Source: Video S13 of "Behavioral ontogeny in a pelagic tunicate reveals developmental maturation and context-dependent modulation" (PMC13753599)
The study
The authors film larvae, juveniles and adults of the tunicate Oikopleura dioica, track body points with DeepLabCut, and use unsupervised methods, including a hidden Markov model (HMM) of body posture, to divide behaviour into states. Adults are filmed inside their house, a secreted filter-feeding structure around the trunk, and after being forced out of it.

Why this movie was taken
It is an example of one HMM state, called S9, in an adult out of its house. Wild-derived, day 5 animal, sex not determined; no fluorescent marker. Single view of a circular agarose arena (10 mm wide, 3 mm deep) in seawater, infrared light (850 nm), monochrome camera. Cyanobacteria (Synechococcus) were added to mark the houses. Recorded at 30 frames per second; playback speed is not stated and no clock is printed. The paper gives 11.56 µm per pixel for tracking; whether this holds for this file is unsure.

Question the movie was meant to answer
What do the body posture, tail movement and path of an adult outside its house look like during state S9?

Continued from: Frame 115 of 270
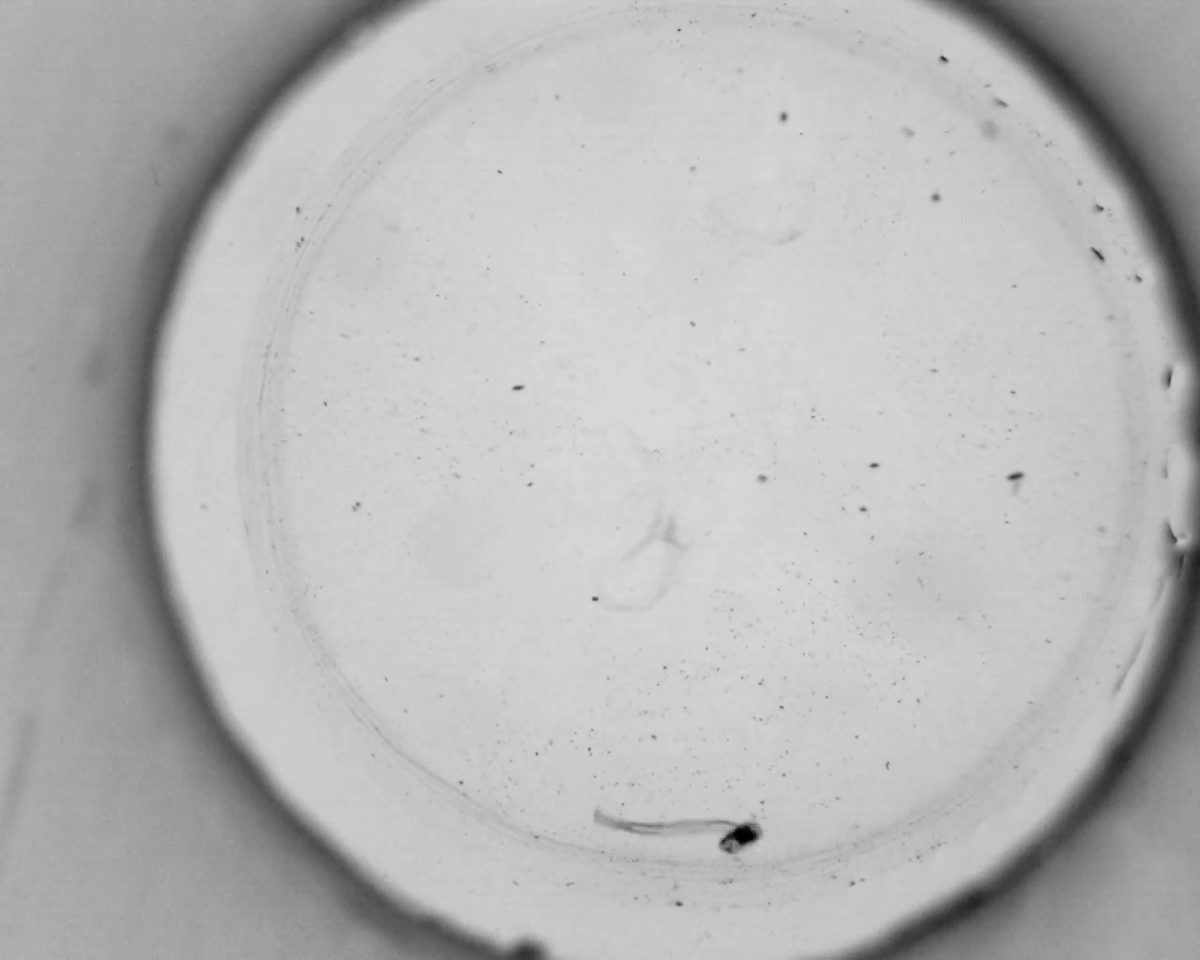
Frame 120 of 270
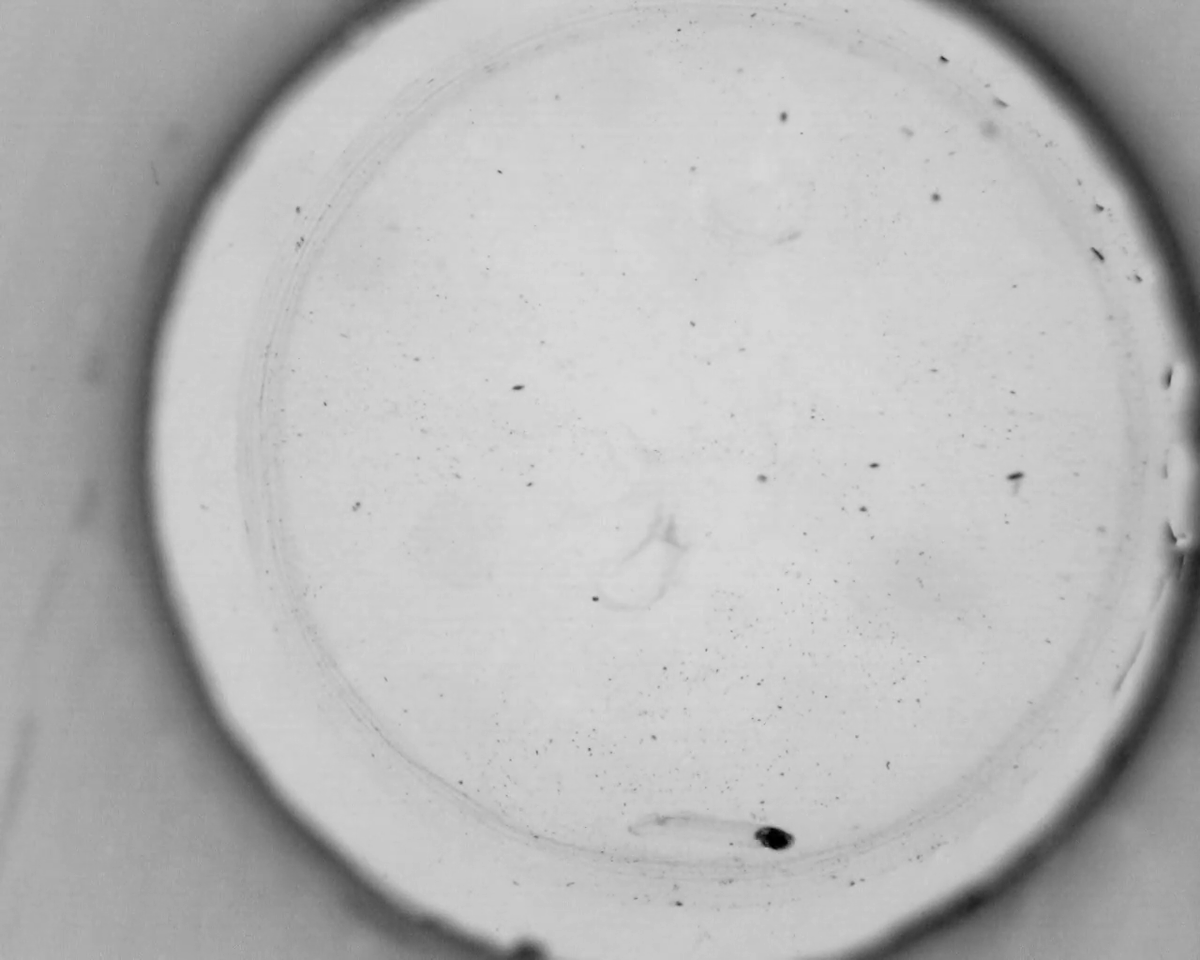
The animal keeps swimming but turns about its long axis, so its beat now probably runs toward and away from the camera. The tail is narrow and bows toward the arena edge at frame 116. By frame 117 its blade is broad and pale, and it stays so through frame 120. The trunk, oblique to the tail at first, comes nearly into line with it.

Known anatomy links these changes: an *Oikopleura* tail beats dorsoventrally relative to the trunk, so a face-on blade goes with a dorsal or ventral view of the trunk. A whole-body roll of about a quarter turn therefore explains more than trunk recoil or tail twisting alone.

The trunk still advances about a quarter of a tail length in five frames (about 0.17 s if playback is real time), so the muscles are probably still producing thrust although side-to-side bending is mostly lost from view. The shifting dense crease in the outer tail fits bending or twisting in depth. Uneven strokes could drive the roll.

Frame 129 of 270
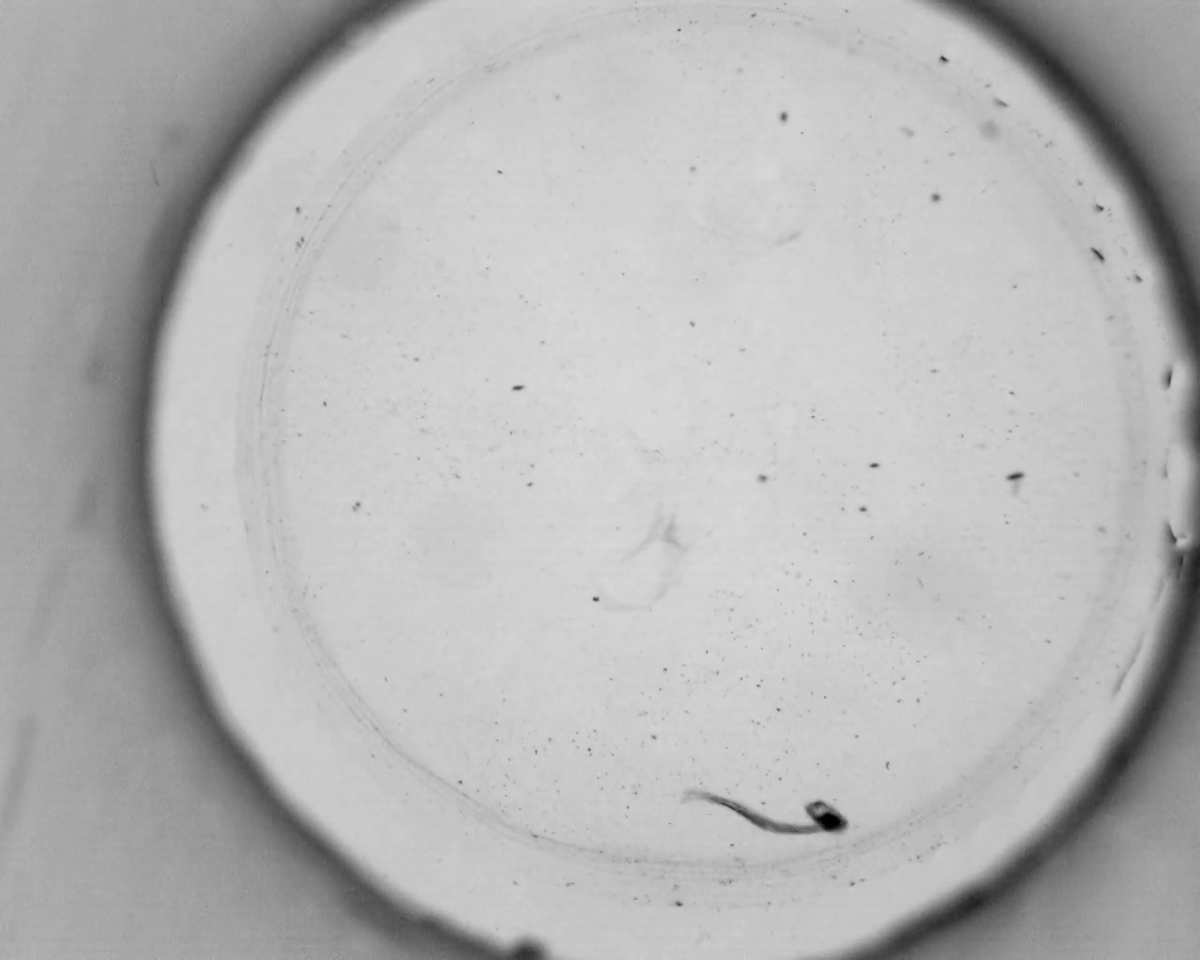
The animal keeps swimming and completes its roll, bringing the beat back into view. The broad, pale tail of frames 120 and 121 narrows by frame 123, and by frame 129 it is thin, dense and S-shaped, so the blade is again mostly edge-on. The trunk changes with it: nearly in line with the tail at first, it ends oblique, with its clear part toward the arena centre and its opaque mass toward the edge. At frame 115 that mass lay centre-side, so the body has probably turned about half a revolution. With the similar switch near frames 104 to 108, this could make one full turn, as in corkscrew swimming, although a single view cannot give the direction of rotation.

The tail alternates between an arch and a straighter shape before forming the S, which fits continued alternation of the muscle bands, sampled too sparsely to give a beat rate. The trunk advances about 0.4 of a tail length in nine frames (about 0.3 s if playback is real time), following the arena's curve. Thrust therefore persisted through the roll.

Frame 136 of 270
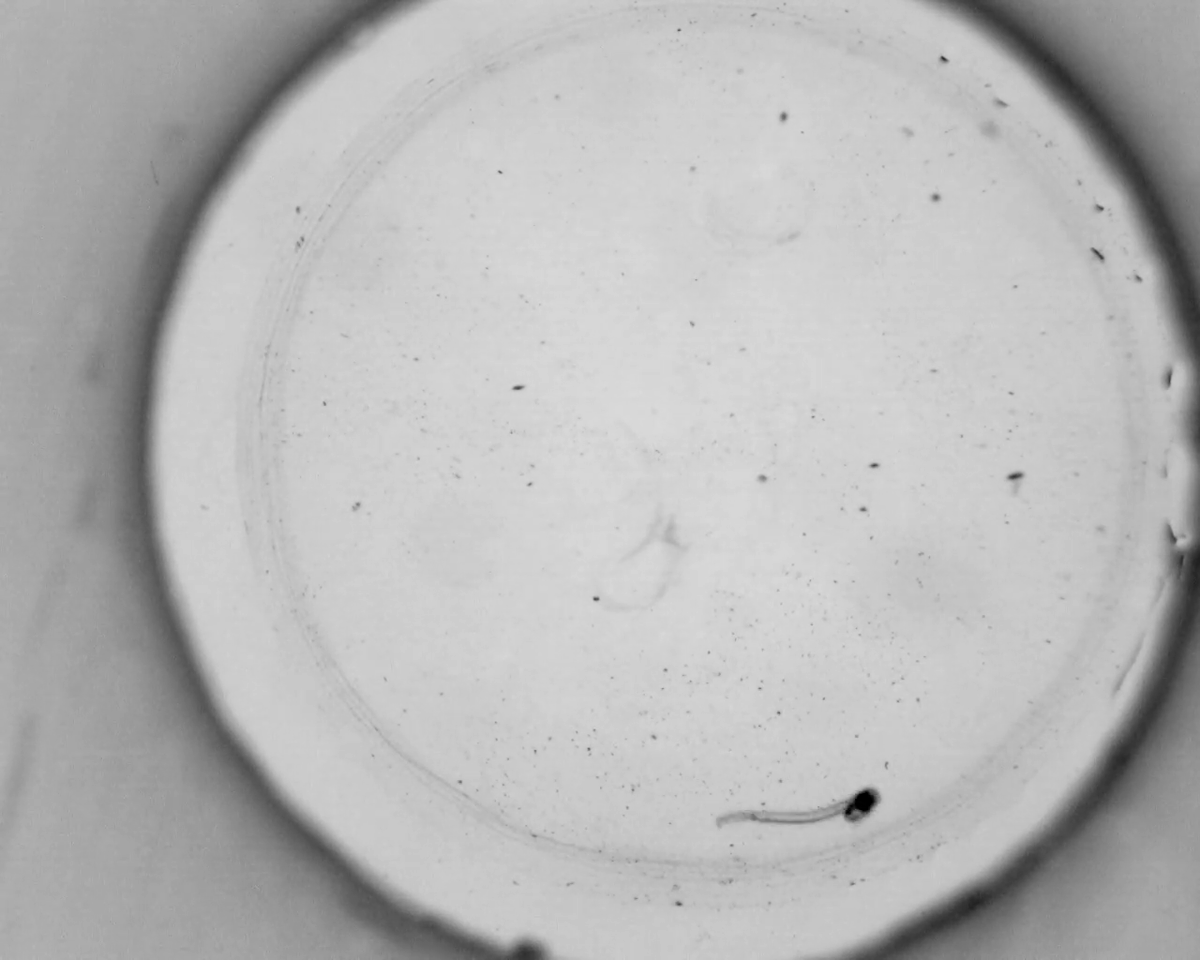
The animal rolls again as it swims, and the repetition makes corkscrew swimming a stronger reading. The tail goes from an S to an arch over frames 129 to 131, as expected from alternating muscle bands, then is broad and pale by frame 133, with the trunk nearly in line behind its leading end. By frame 136 the tail is narrower again and the trunk oblique, its opaque mass now centre-side instead of edge-side, so the body has probably turned another half revolution.

Face-on views near frames 105, 119 and 134 are about 14 to 15 frames apart, suggesting one full turn per second or so if playback is real time. This regularity favours a steady torque, perhaps from a twisted or asymmetric tail stroke, over chance tumbling. Rocking back and forth through half a turn would look similar in one view.

The trunk advances about 0.3 of a tail length, so thrust persists even while bending is hidden in depth.

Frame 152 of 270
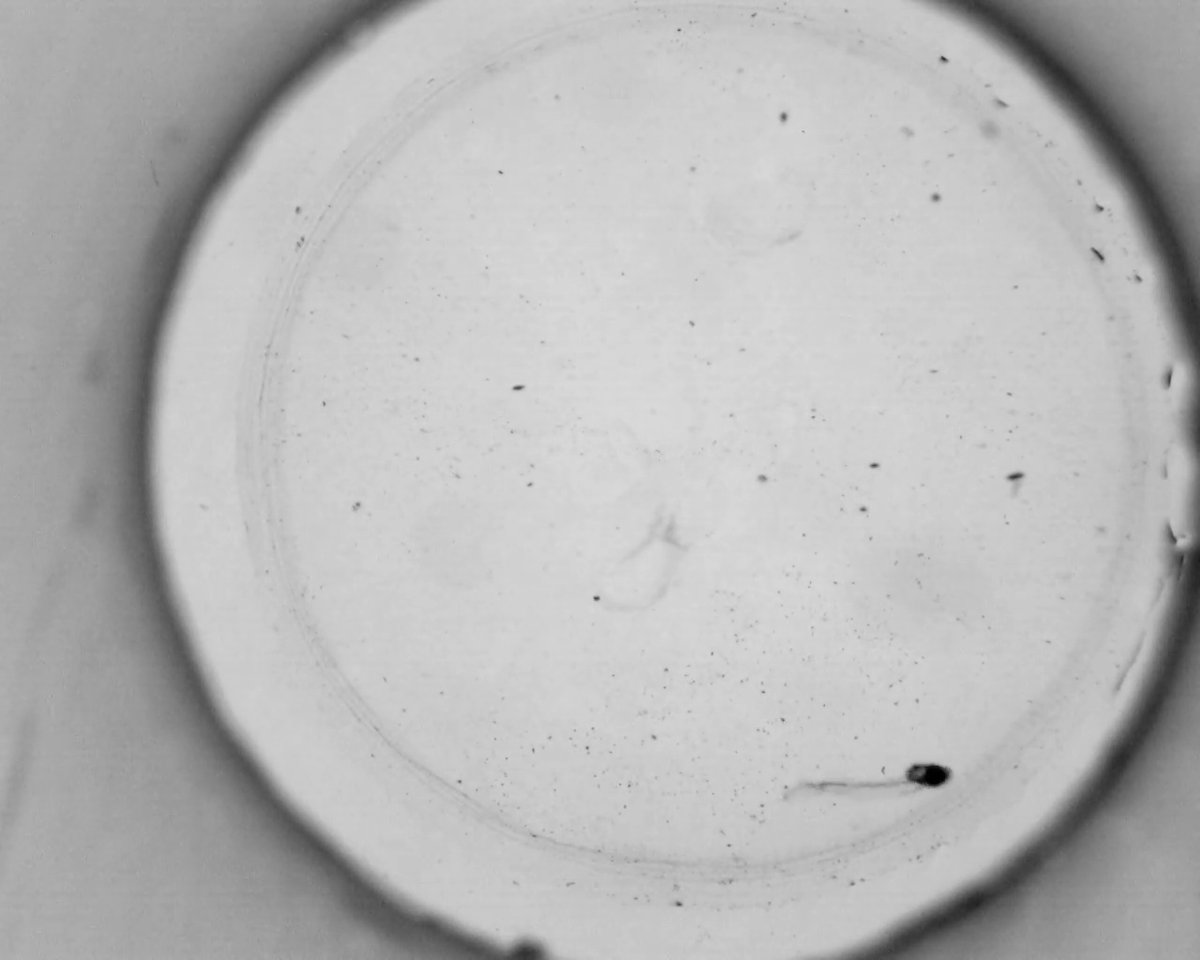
The animal swims on through most of another half turn, which adds to the case for corkscrew swimming. Frames 137 and 138 still show strong strokes in the plane of view: the tail is thin, dense and deeply arched toward the arena centre. The blade then turns broad and pale from about frame 139 and is only starting to narrow by 152. The tail meets the centre side of the trunk at first, but its edge side at the end. This switch is expected if the dorsoventral beat plane has turned over, although trunk rocking could exaggerate it.

This face-on phase is long, about 14 frames, like the one near frames 117 to 126, whereas those at 104 to 107 and 133 to 135 lasted only three or four. Long and short phases thus alternate, as expected if opposite faces of a lopsided swimmer come round in turn. In the long phases the trunk often looks short and wholly opaque; in the short ones it stays longer. Rocking back and forth should show the same face each time, so this difference favours rotation in one direction, though its sense is not resolved.

The trunk advances about half a tail length in 16 frames (about 0.5 s if playback is real time), following the arena's curve and somewhat more slowly than before. Such continued progress means the muscle bands are probably still beating, even while their bends are hidden in depth.

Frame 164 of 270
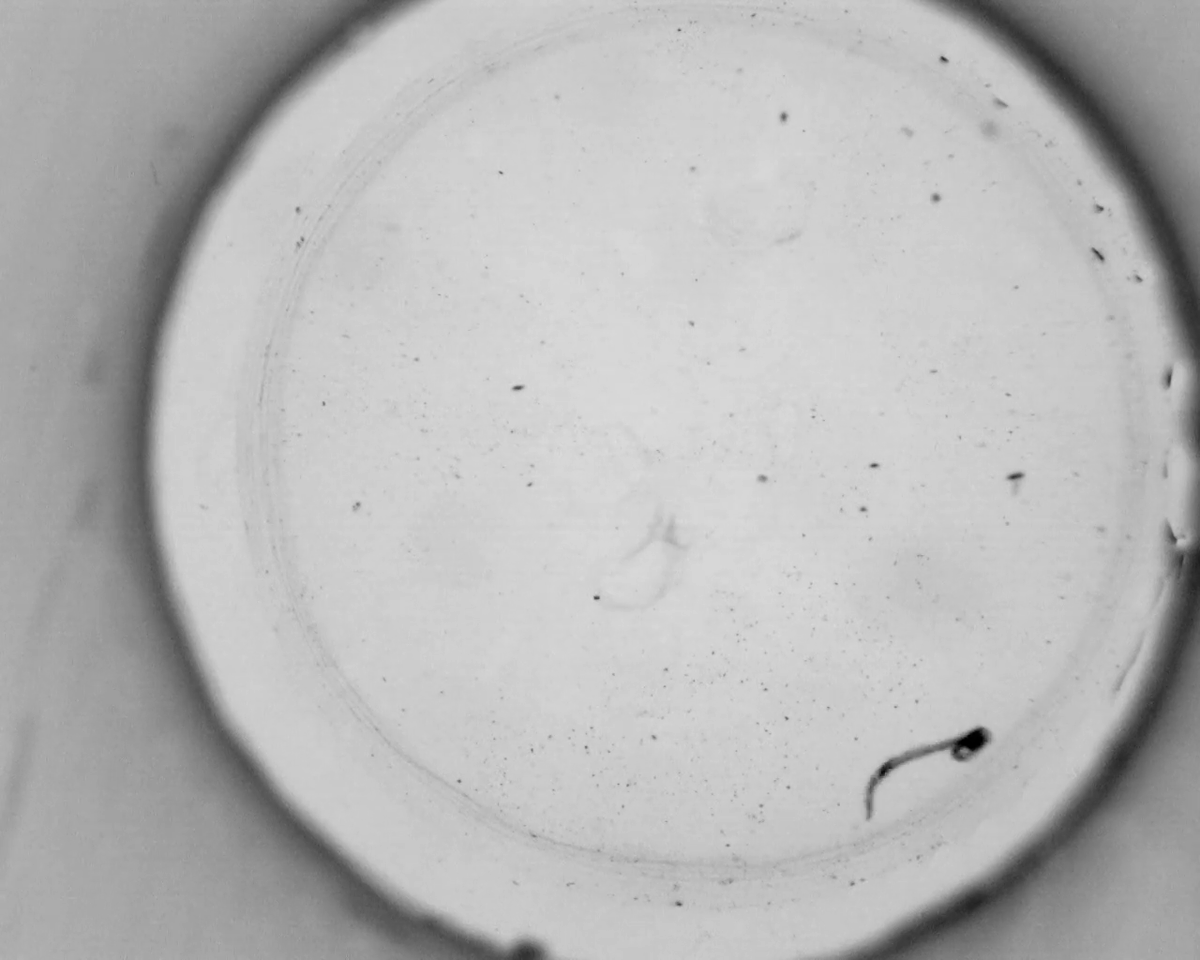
The animal keeps driving its tail muscles while it rolls through about another half turn, so thrust and rotation still go together. Between frames 154 and 155 (about 0.03 s if playback is real time) the tail goes from a shallow curve to a deep bow toward the arena edge, which it still holds at 156. That is too fast for settling and fits strong shortening of one muscle band. The blade is then broad and very pale by frames 160 to 162, and at frame 164 it is thin and dense again, bowed toward the arena centre with its tip hooked edgeward.

The tail also leaves the trunk on the edge side at frame 156 but on the centre side at frame 164, as expected if the dorsoventral beat plane has turned over. This face-on phase is short, continuing the alternation of short and long ones. The densest edge-on views, near frames 101, 130 and 156 and near 109, 137 and 164, recur every 26 to 29 frames, so one full turn takes about 0.9 s if playback is real time. The roll is therefore steady from turn to turn even though its two halves differ, which fits a torque produced by the beating tail. Corkscrew swimming remains the best reading.

The trunk advances about 0.4 of a tail length in 12 frames, its heading turning with the arena wall. Wall guidance is plausible, though no contact is resolved.

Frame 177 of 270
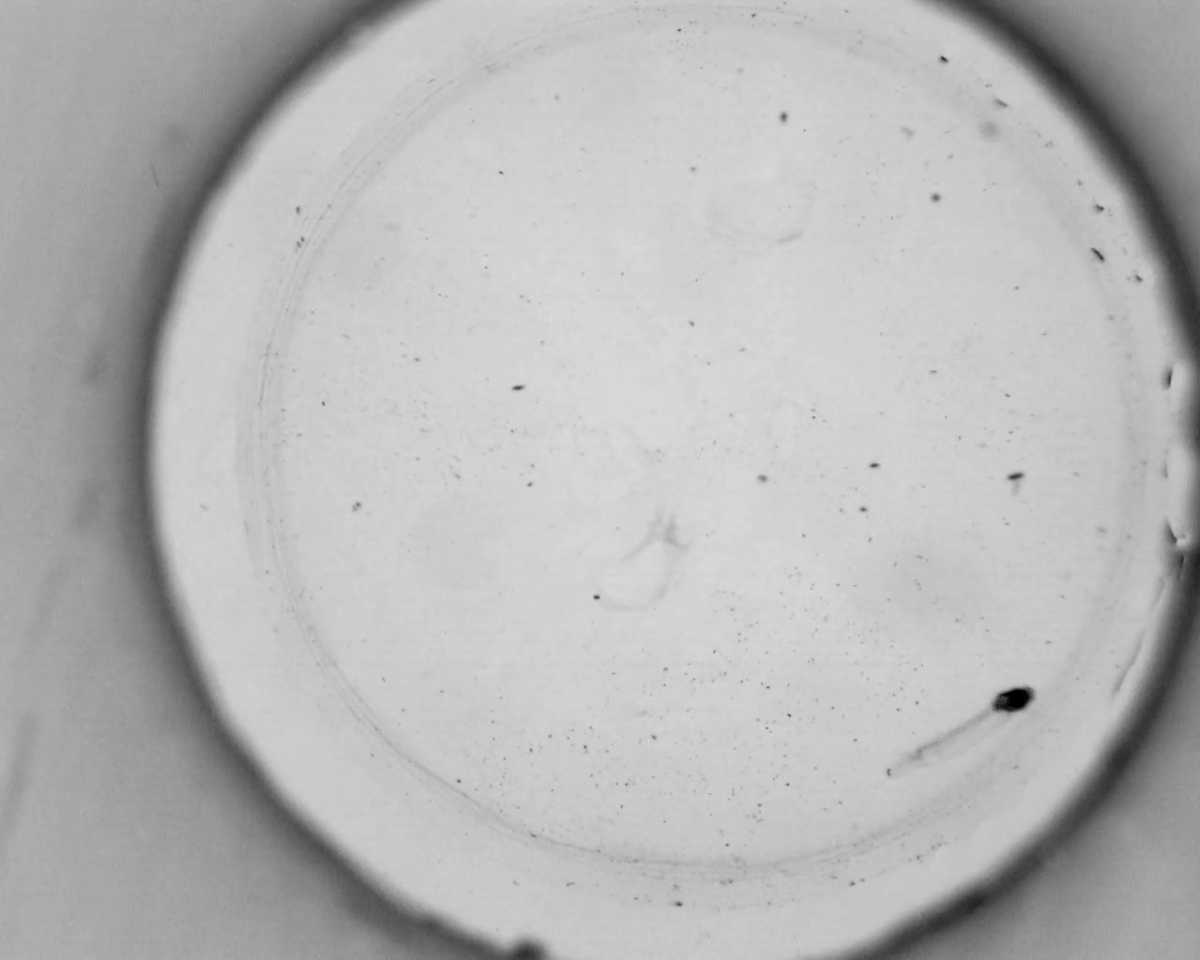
The animal keeps swimming while it rolls about another quarter turn, carrying its tail beat out of the plane of view. Between frames 164 and 166 (about 0.07 s if playback is real time) the tail's main bow switches from the arena-centre side to the edge side, which fits the opposing muscle bands contracting in turn. The tail then becomes broad and pale by about frame 171 and stays nearly straight, only starting to narrow at frame 177.

The trunk changes with it: its clear region is lost behind or beside the opaque mass, probably gut or gonad seen from another side. This supports whole-body rotation over twisting of the tail alone, though the second half of the turn has yet to appear.

The trunk advances about 0.45 of a tail length in 13 frames. After the first, larger shift, its steps stay even instead of fading as they did when the first bout ended. The straight-looking tail is therefore probably still beating in depth, not resting.

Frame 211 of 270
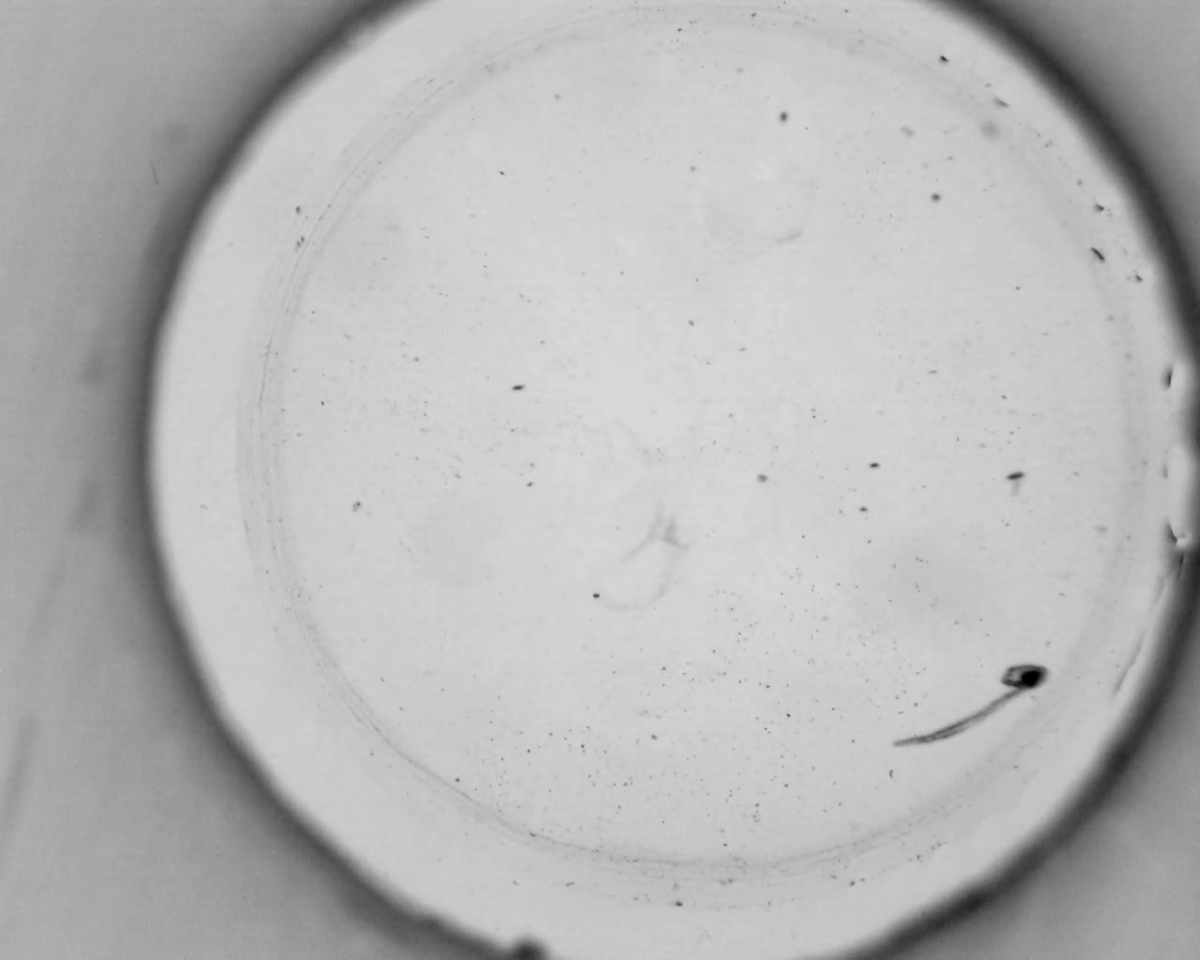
The tail muscles give a last few strokes and then the swimming drive shuts off abruptly, ending the second bout at frame 183. As the blade turns out of face-on, its bends come back into view: the tail bows toward the arena centre at 179, toward the edge at 180, and hooks near its base at 182. The beat had therefore gone on while hidden in depth. The trunk makes a last advance of about a fifth of a tail length, then holds its place from 184 through 211, so the rest has lasted almost 1 s if playback is real time. The bout ran 87 frames (roughly 2.9 s) and its speed fell by nearly half, from about 1.7 to 1 tail length per second. This fits motor output organised as bursts and pauses.

The second quarter of the roll is completed before the stop: the clear part of the trunk reappears on the centre side and the tail leaves the trunk on the edge side, opposite to frame 164. Fast rotation stops when propulsion does, which supports tail strokes as the source of the torque over passive tumbling.

The resting tail then bows slowly concave toward the arena centre and becomes thinner and denser, much as in the first pause, with the trunk's clear part again on the concave side. This repeat suggests a usual resting posture, but weak tone in one muscle band and slow residual roll exposing a passive curve remain hard to separate.

